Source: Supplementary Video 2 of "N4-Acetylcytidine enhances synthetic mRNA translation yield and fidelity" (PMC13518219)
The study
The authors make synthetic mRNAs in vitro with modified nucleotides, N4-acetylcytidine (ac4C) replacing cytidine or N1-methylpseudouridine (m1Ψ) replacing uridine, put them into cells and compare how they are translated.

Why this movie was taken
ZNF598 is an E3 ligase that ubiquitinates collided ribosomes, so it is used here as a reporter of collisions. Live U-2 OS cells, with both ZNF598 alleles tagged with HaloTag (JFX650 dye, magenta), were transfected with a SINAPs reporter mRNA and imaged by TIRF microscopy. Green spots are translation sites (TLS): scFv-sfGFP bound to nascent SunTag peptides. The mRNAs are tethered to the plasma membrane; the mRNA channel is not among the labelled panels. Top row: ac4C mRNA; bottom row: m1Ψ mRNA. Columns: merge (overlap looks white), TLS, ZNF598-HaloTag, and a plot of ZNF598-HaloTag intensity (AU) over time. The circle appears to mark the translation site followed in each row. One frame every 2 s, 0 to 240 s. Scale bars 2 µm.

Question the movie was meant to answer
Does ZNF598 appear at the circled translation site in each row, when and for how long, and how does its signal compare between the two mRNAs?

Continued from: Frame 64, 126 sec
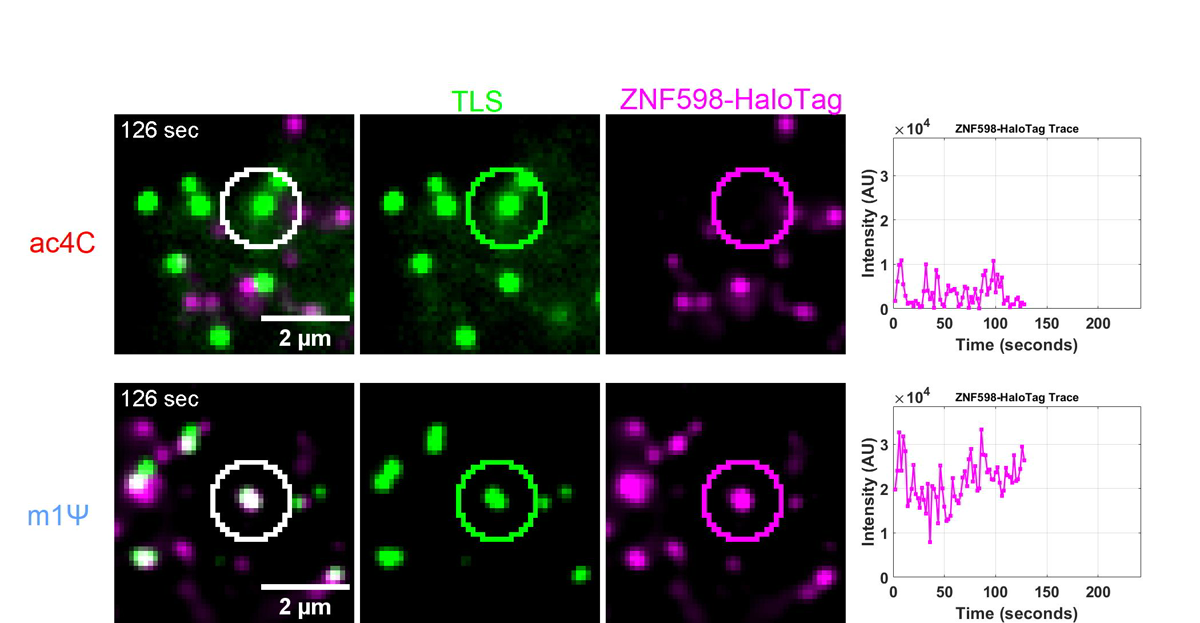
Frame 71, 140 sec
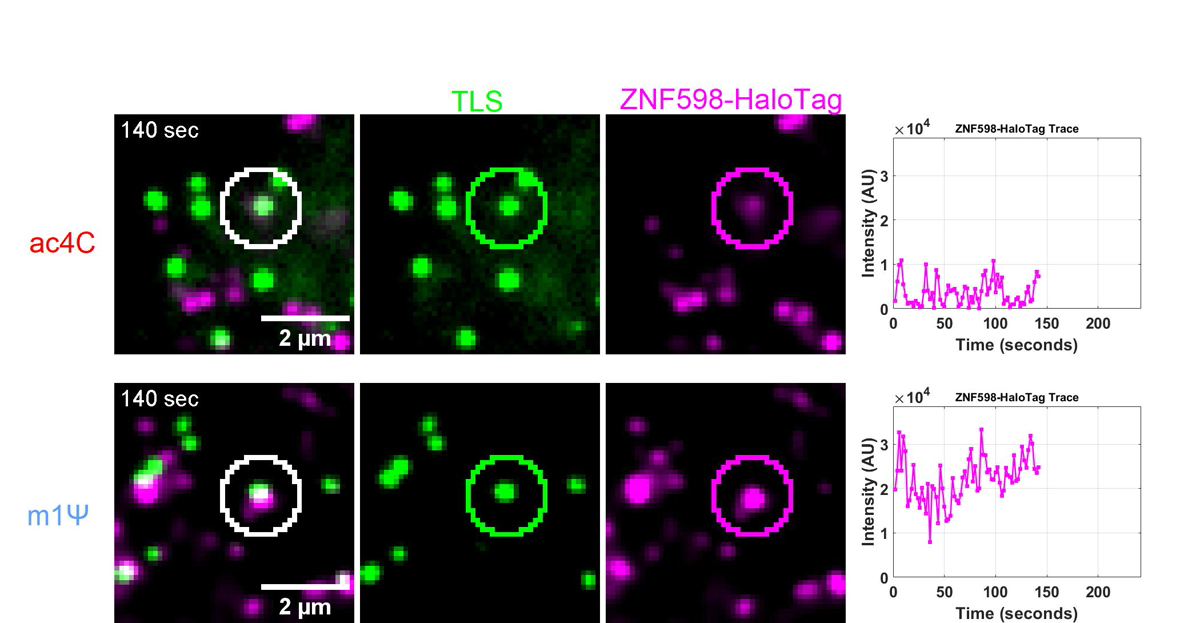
The gap on ac4C ends and ZNF598 binds again, after roughly 20 s with little signal. A faint, diffuse contact at 128–130 s (up to about 0.5 × 10⁴ AU) is gone by 132 s. A small spot then forms on the nascent peptide at 136 s and reaches about 0.8 at 138 s, and it is still there, more diffuse, at 140 s. This peak is near the earlier ones and the polysome persisted through the gap, so ZNF598 is probably rebinding a few newly collided ribosomes.

On m1Ψ, ZNF598 stays bound throughout, rising to about 3.2 at 132 s and settling near 2.4. Haze around the site at 132 s may inflate that rise. At 140 s its centre sits slightly off the nascent peptide, perhaps because the two signals occupy different parts of the polysome.

The paired m1Ψ neighbours resolve into two sites, with ZNF598 now mostly beside them, so its residence on those mRNAs was shorter than on the followed one.

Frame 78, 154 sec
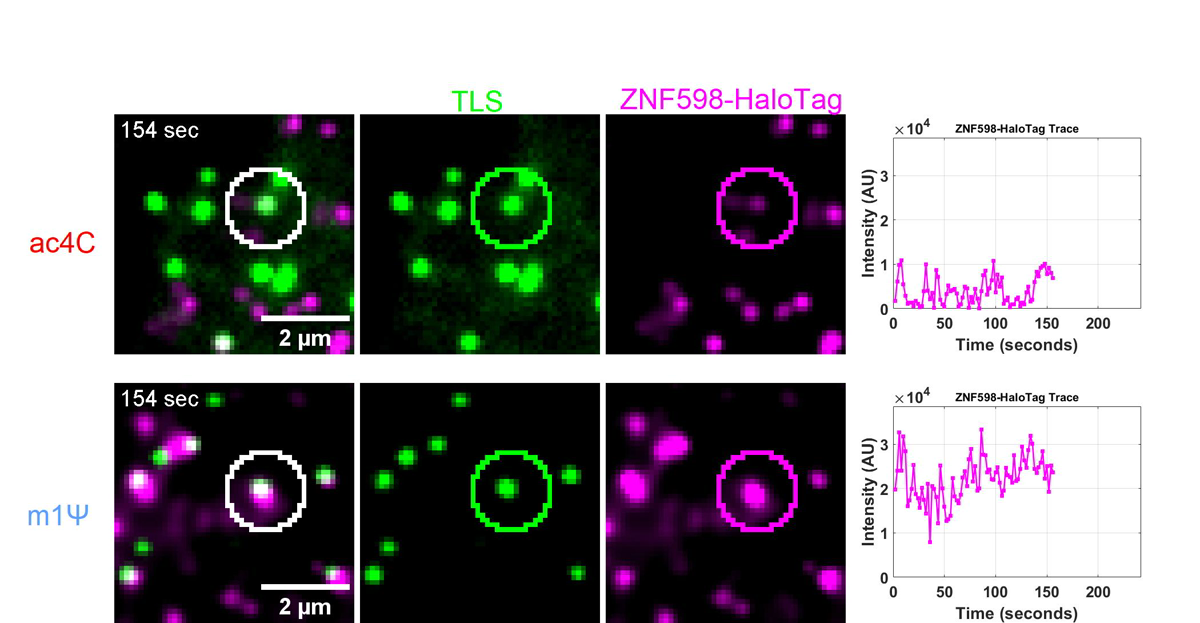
ZNF598 stays on the ac4C polysome, making this one of its longest and steadiest visits. The signal climbs from about 0.7 to 1.0 × 10⁴ AU at 146 s and eases to about 0.7 at 154 s without reaching baseline, so the bout begun at 136 s has lasted about 18 s. The peak again stops near 1 × 10⁴ AU, suggesting that a few copies bind for longer rather than many more joining, perhaps at a slower-clearing collision. From 146 s, however, the spot is sometimes elongated or diffuse, and a separate faint spot lies beside it at 154 s, so nearby mobile ZNF598 may contribute.

A second ac4C site, almost always bare in the first two minutes, also recruits ZNF598: a spot forms on it at 142 s, fades by 146 s and is back strongly at 154 s. The longer visits are therefore not peculiar to the followed mRNA.

On m1Ψ, ZNF598 remains bound. Its signal fluctuates between about 1.9 and 2.8, still two- to three-and-a-half-fold above ac4C, with the dip at 150 s recovering, consistent with exchange. A small neighbouring m1Ψ site, without clear ZNF598 at 140 s, carries a spot from 148 s that peaks at 150 s and weakens but remains, showing recruitment to an mRNA that was already being translated.

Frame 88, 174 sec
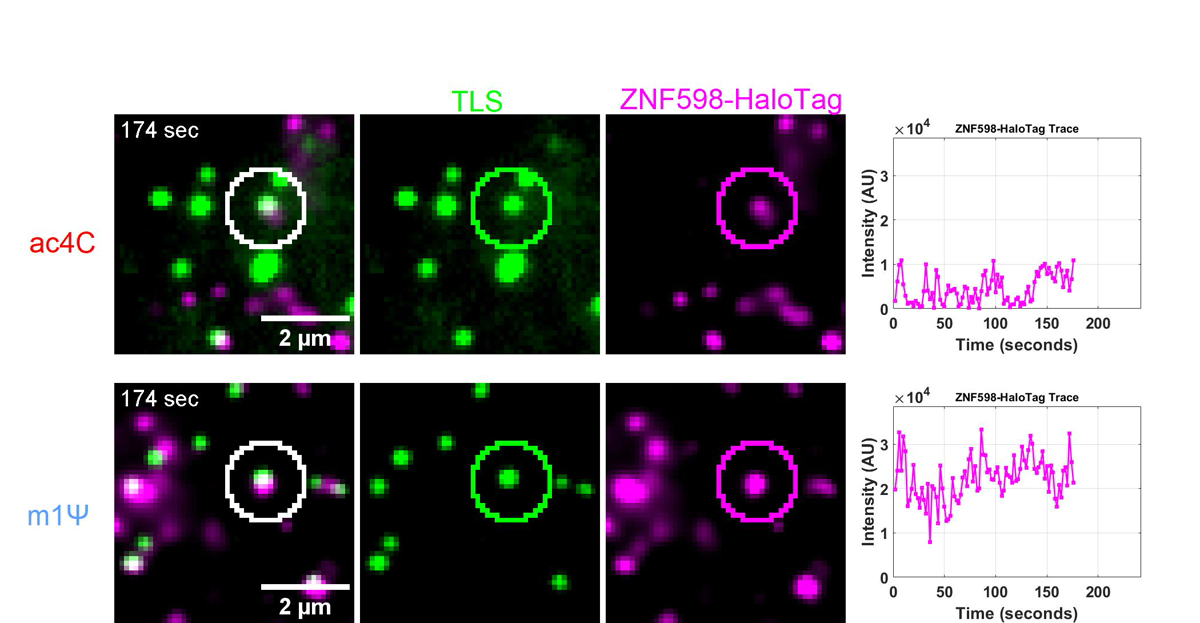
ZNF598 now remains on the ac4C polysome for its longest bout yet, so brief visits are not a fixed property of this mRNA. The signal stays above baseline for about 38 s from 136 s, reading near 1.0 × 10⁴ AU around 160 s, dipping to about 0.4–0.5 near 164 and 170 s, and returning to about 1.1 by 174 s. The ceiling has not risen, so a few ZNF598 copies are probably exchanging at a slow-clearing collision or a rapid series of them. The last spot is elongated and extends off the nascent peptide, so nearby ZNF598 may add to that reading.

The second ac4C site does the same: ZNF598 stays on its nascent peptide in every frame, at a brightness like the followed site's peaks. Two ac4C mRNAs thus hold ZNF598 for tens of seconds, while most other ac4C sites around them stay bare.

On m1Ψ, ZNF598 stays bound, falling to about 1.6 at 158 s, peaking near 3.2 at 170 s and ending near 2.1, while the nascent peptide shows no comparable rise. At the 158 s dip the two mRNAs differ less than twofold; during this stretch they differ more in ZNF598 amount than residence. The small m1Ψ neighbour elongates and resolves into two dim sites, with ZNF598 mainly at the outer one, suggesting separate mRNAs with unequal recruitment.

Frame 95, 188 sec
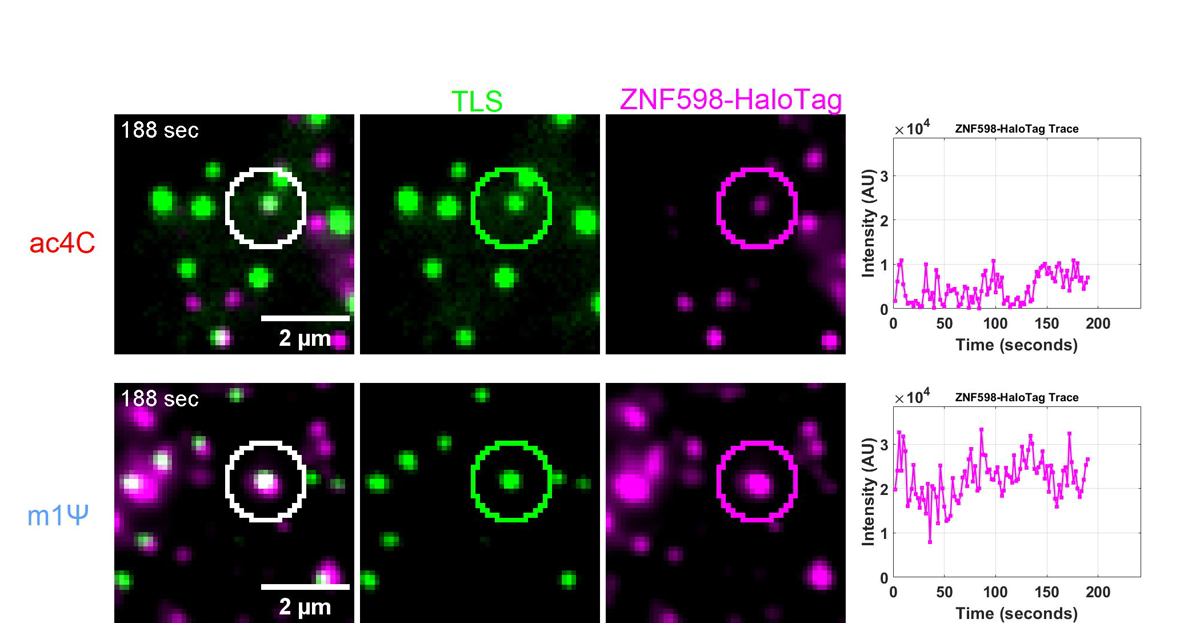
ZNF598 stays on the ac4C polysome at a lower level, extending the bout begun at 136 s to about 52 s. Its signal reads about 1.0 × 10⁴ AU at 178 s, slips to about 0.4 at 184 s and returns to about 0.7, and a small spot remains on the nascent peptide. At 178 s that spot is compact, yet gives nearly the same reading as the elongated one at 174 s, so nearby ZNF598 need not have added much then. A few copies are probably still exchanging at slow-clearing or recurring collisions. The second ac4C site also keeps its ZNF598 throughout. A bright scFv-sfGFP body separates from a stationary neighbouring site and passes beside the followed one at 178–180 s without a lasting rise in ZNF598. Its mobility suggests an untethered mRNA or a cluster of finished SunTag protein.

On m1Ψ, ZNF598 never leaves, dipping to about 1.8 at 180 s and recovering to about 2.7, roughly fourfold above ac4C. Haze around the site at 176–180 s may add to the readings. The outer dim m1Ψ neighbour loses most of its ZNF598 by 184 s but keeps nascent peptide, so collisions on that mRNA probably cleared without ending its translation.

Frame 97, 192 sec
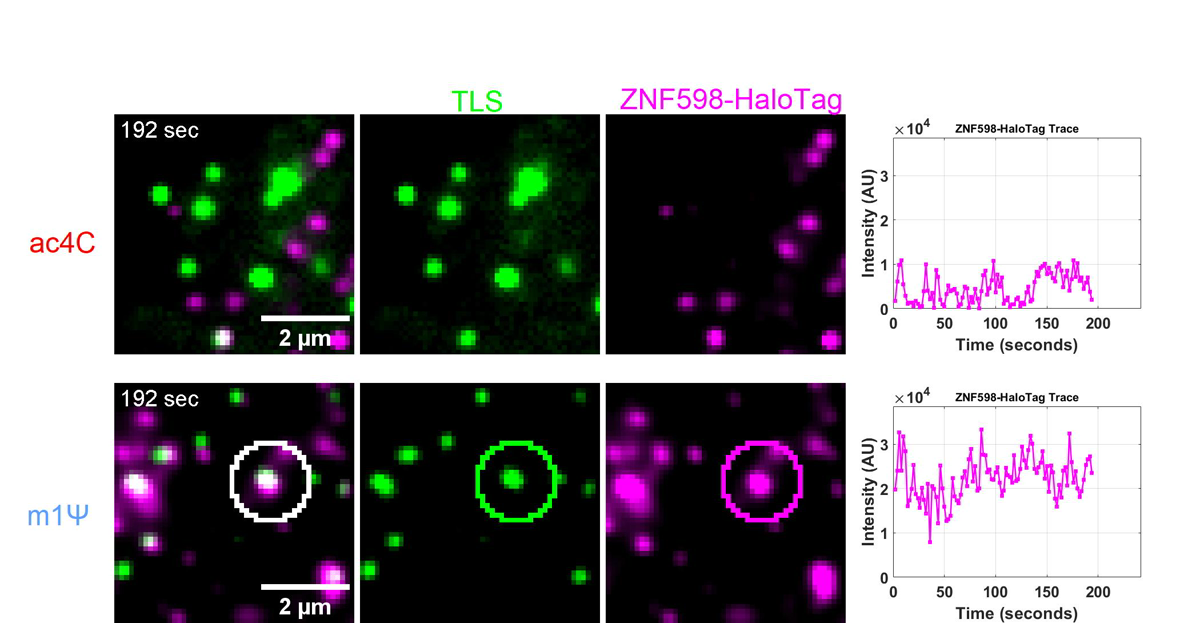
ZNF598 leaves the ac4C polysome, ending the bout begun at 136 s after about 54 s. Its signal falls from about 0.7 to 0.4 × 10⁴ AU at 190 s and 0.2 at 192 s, and no spot remains where the site was. This departure is harder to read than earlier ones, because a bright scFv-sfGFP body arrives at 190 s beside the nearest ac4C site, and by 192 s body, neighbour and followed site look like one elongated mass. The tail of that mass lies about where the nascent peptide was, so the polysome is probably hidden rather than lost, but the marking circle is gone and the site can no longer be followed separately. The mass carries no clear ZNF598, so the arriving body may be finished SunTag protein or another mRNA without lasting collisions. A second bright body, first seen nearby at 188 s, is gone by 192 s, so such bodies are mobile. Elsewhere, the ac4C site that has held ZNF598 since 154 s still does, so the departure is specific to the followed mRNA.

On m1Ψ, ZNF598 stays bound as a compact spot on the nascent peptide at about 2.4–2.7, consistent with a lasting pool of collided ribosomes.

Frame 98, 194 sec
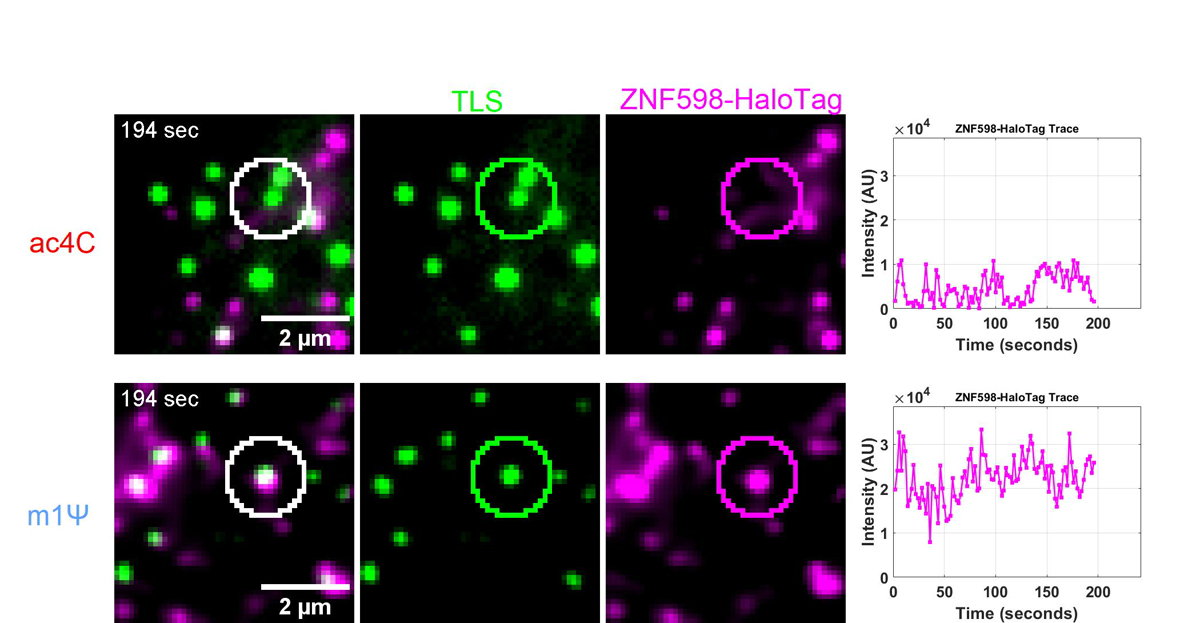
The ac4C polysome is still there and carries no bound ZNF598. The merged scFv-sfGFP mass has separated, leaving a distinct nascent-peptide spot at the followed position and the neighbouring ac4C site about 0.45 µm away, closer than the roughly 0.65 µm of a few seconds before. This supports the idea that the polysome was hidden at 192 s, not lost. ZNF598 reads only about 0.15 × 10⁴ AU. Faint haze lies around the nascent peptide but forms no spot on it, so the bout begun at 136 s did end, probably because its collisions cleared. A bright scFv-sfGFP spot now overlaps strong ZNF598 at the edge of the circled area, but ZNF598 was in that area before the scFv-sfGFP arrived, so this is probably a chance meeting. The ac4C site that has held ZNF598 since 154 s is the better evidence that ac4C mRNAs differ from one another.

On m1Ψ, ZNF598 stays as a compact spot on the nascent peptide at about 2.6, consistent with lasting collisions. Beside it, the large ZNF598 accumulation spreads toward a neighbouring translation site, so the stronger signal there may be haze rather than new recruitment.

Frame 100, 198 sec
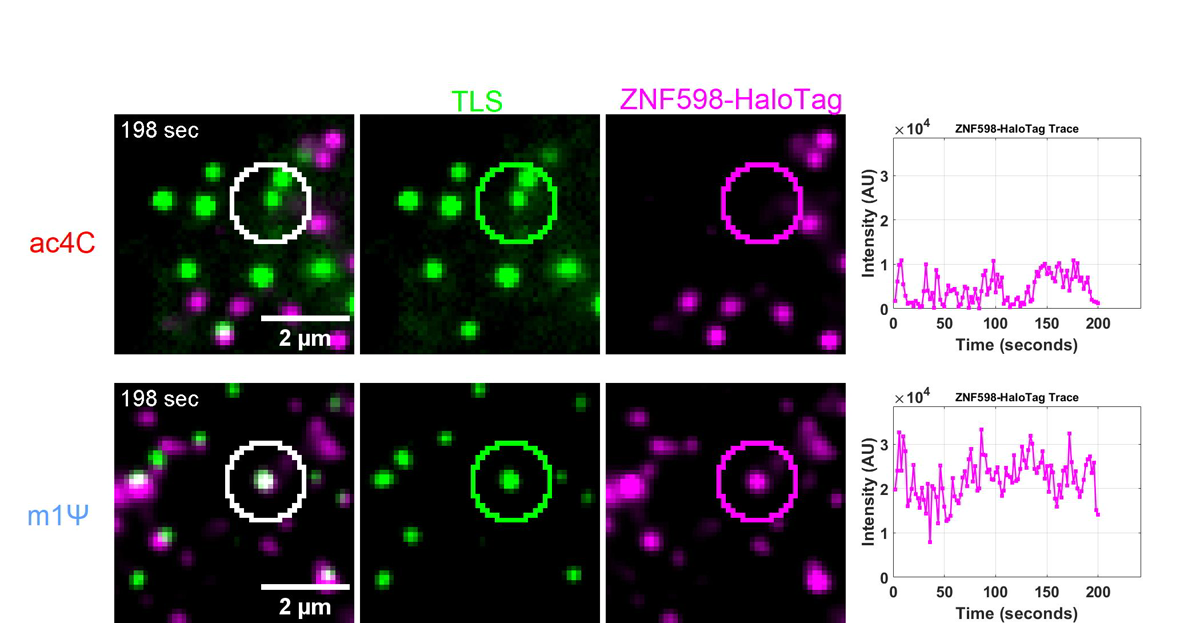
The m1Ψ polysome loses nearly half of its ZNF598 signal but keeps a compact spot. The reading falls from about 2.6 to 1.5 × 10⁴ AU within 2 s, then to 1.4, its lowest since the first minute, while the nascent peptide stays about as bright. Several copies may have left, perhaps as some collided ribosomes cleared and others remained. But ZNF598 signal in the rest of the field falls by about a third in the same 2 s, mainly as the large accumulation and its haze thin into separate spots, so part of the drop may be shared background or a change in what the TIRF field reaches. Earlier dips recovered, so this need not be lasting loss. Much of the accumulation's spread at 194 s was transient haze.

The followed ac4C polysome remains translating without ZNF598, at about 0.1–0.2. A bright scFv-sfGFP body crowds beside it at 196 s and is gone by 198 s. The ZNF598 spot at the circle's edge stays after the scFv-sfGFP spot there has gone, which supports a chance overlap at 194 s. The other ac4C site keeps its ZNF598.

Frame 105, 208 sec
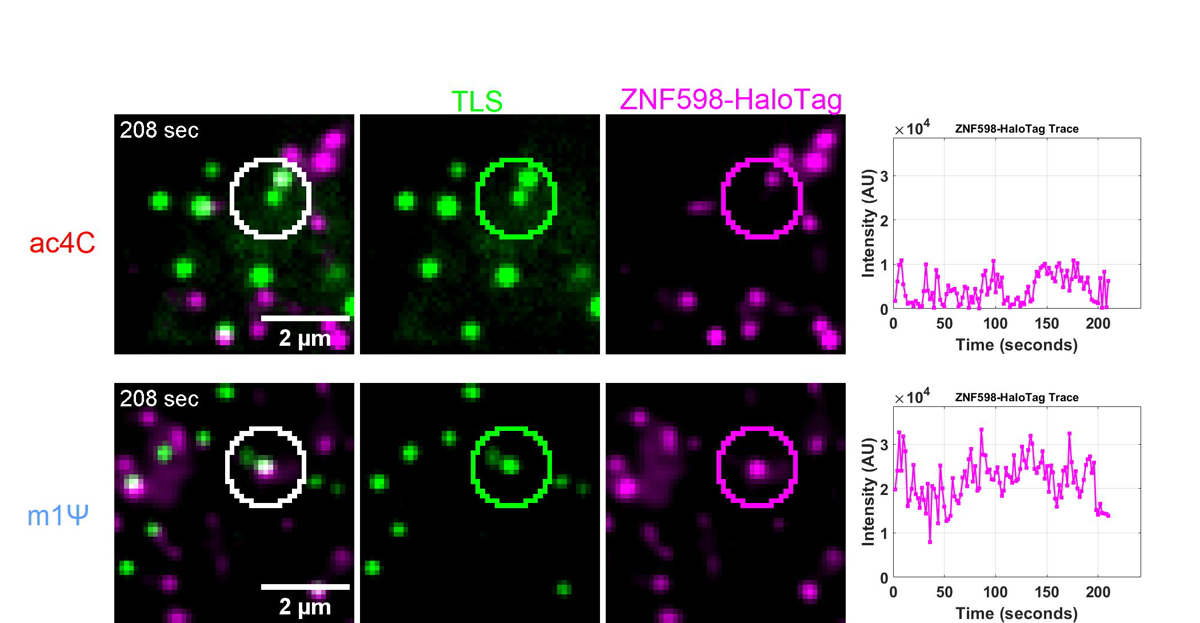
ZNF598 touches the followed ac4C polysome only in single-frame contacts, while the m1Ψ polysome keeps a smaller but steady load. On ac4C, a spot forms on the nascent peptide at 200 s (about 0.7 × 10⁴ AU), is gone at 202 s, returns slightly offset at 204 s (about 0.8) and is gone again at 206 s. Such brief contacts probably reflect sampling or very short-lived collisions, though passing ZNF598 could look alike. The reading of about 0.6 at 208 s should not be counted as another visit, because the spot lies on the neighbouring scFv-sfGFP site, now about 0.45 µm away and probably a separate translated mRNA. The followed nascent-peptide spot is also about a fifth dimmer than during the long bout while two other ac4C sites hold steady, so it may now carry fewer ribosomes. The ac4C site that gained ZNF598 earlier still holds it, after more than 50 s without a break.

On m1Ψ, the drop at 196–198 s has not reversed: ZNF598 holds at about 1.4–1.65. The nascent peptide dims by roughly a seventh from 200 s, and ZNF598 spots and haze across the m1Ψ field also weaken. Loss of some copies as collisions clear remains possible, but the shared fall means that a change in focus or in local ZNF598 could explain part of it. The remaining ZNF598 is still about twice the brief ac4C peaks.

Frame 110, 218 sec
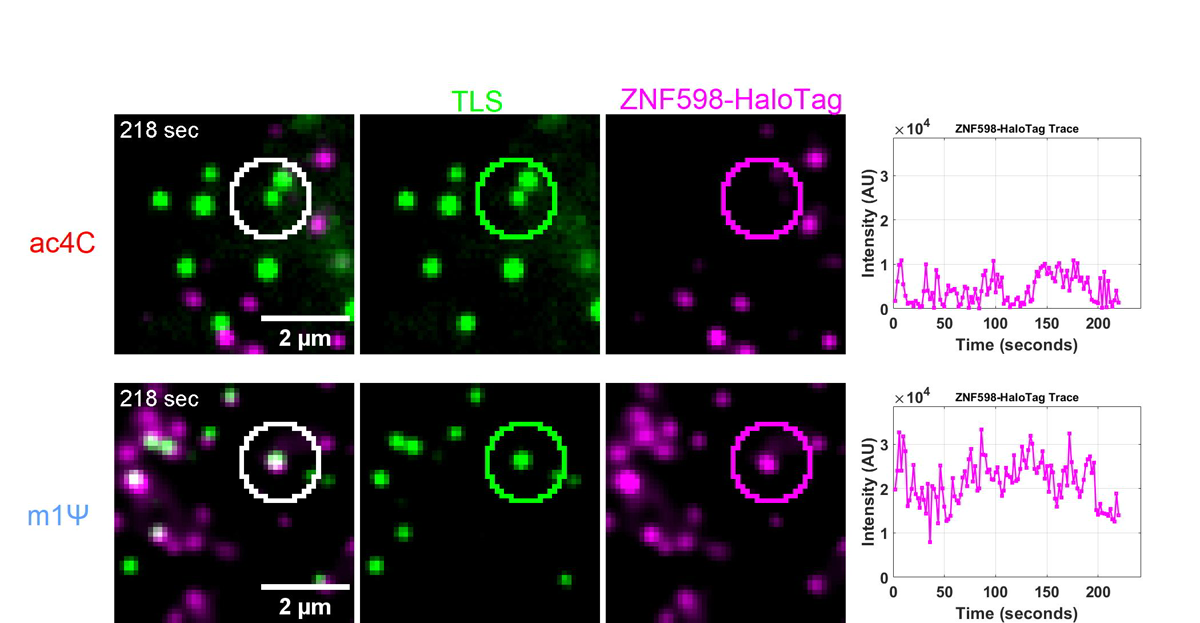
The followed ac4C polysome is again translating without bound ZNF598, while the m1Ψ polysome keeps a reduced load. On ac4C, no clear ZNF598 spot forms on the nascent peptide. The signal stays near baseline apart from about 0.4 × 10⁴ AU at 216 s, when there is only faint ZNF598 at the site. ZNF598 on the adjacent ac4C site is gone by 210 s, so that too was a brief contact. Strong ZNF598 spots pass close by without binding, so the followed polysome probably has few collided ribosomes now, rather than lacking ZNF598 to bind. The ac4C site that held ZNF598 since 154 s changes too: from 210–212 s nascent peptide and ZNF598 separate by about 0.3 µm and stay side by side, so the polysome may have lost its ZNF598 or the two may mark different parts of it.

On m1Ψ, ZNF598 holds at about 1.3–1.5, reaches 1.9 at 216 s and returns to 1.4, moving with the nascent peptide as the site shifts by about a third of a micrometre. The lower plateau has lasted about 20 s, consistent with fewer copies on remaining collisions, though focus or bleaching could contribute. ZNF598 brightens across the neighbourhood at 216 s, so that rise may not be recruitment. At 218 s another m1Ψ site overlaps ZNF598, but one frame cannot establish binding.

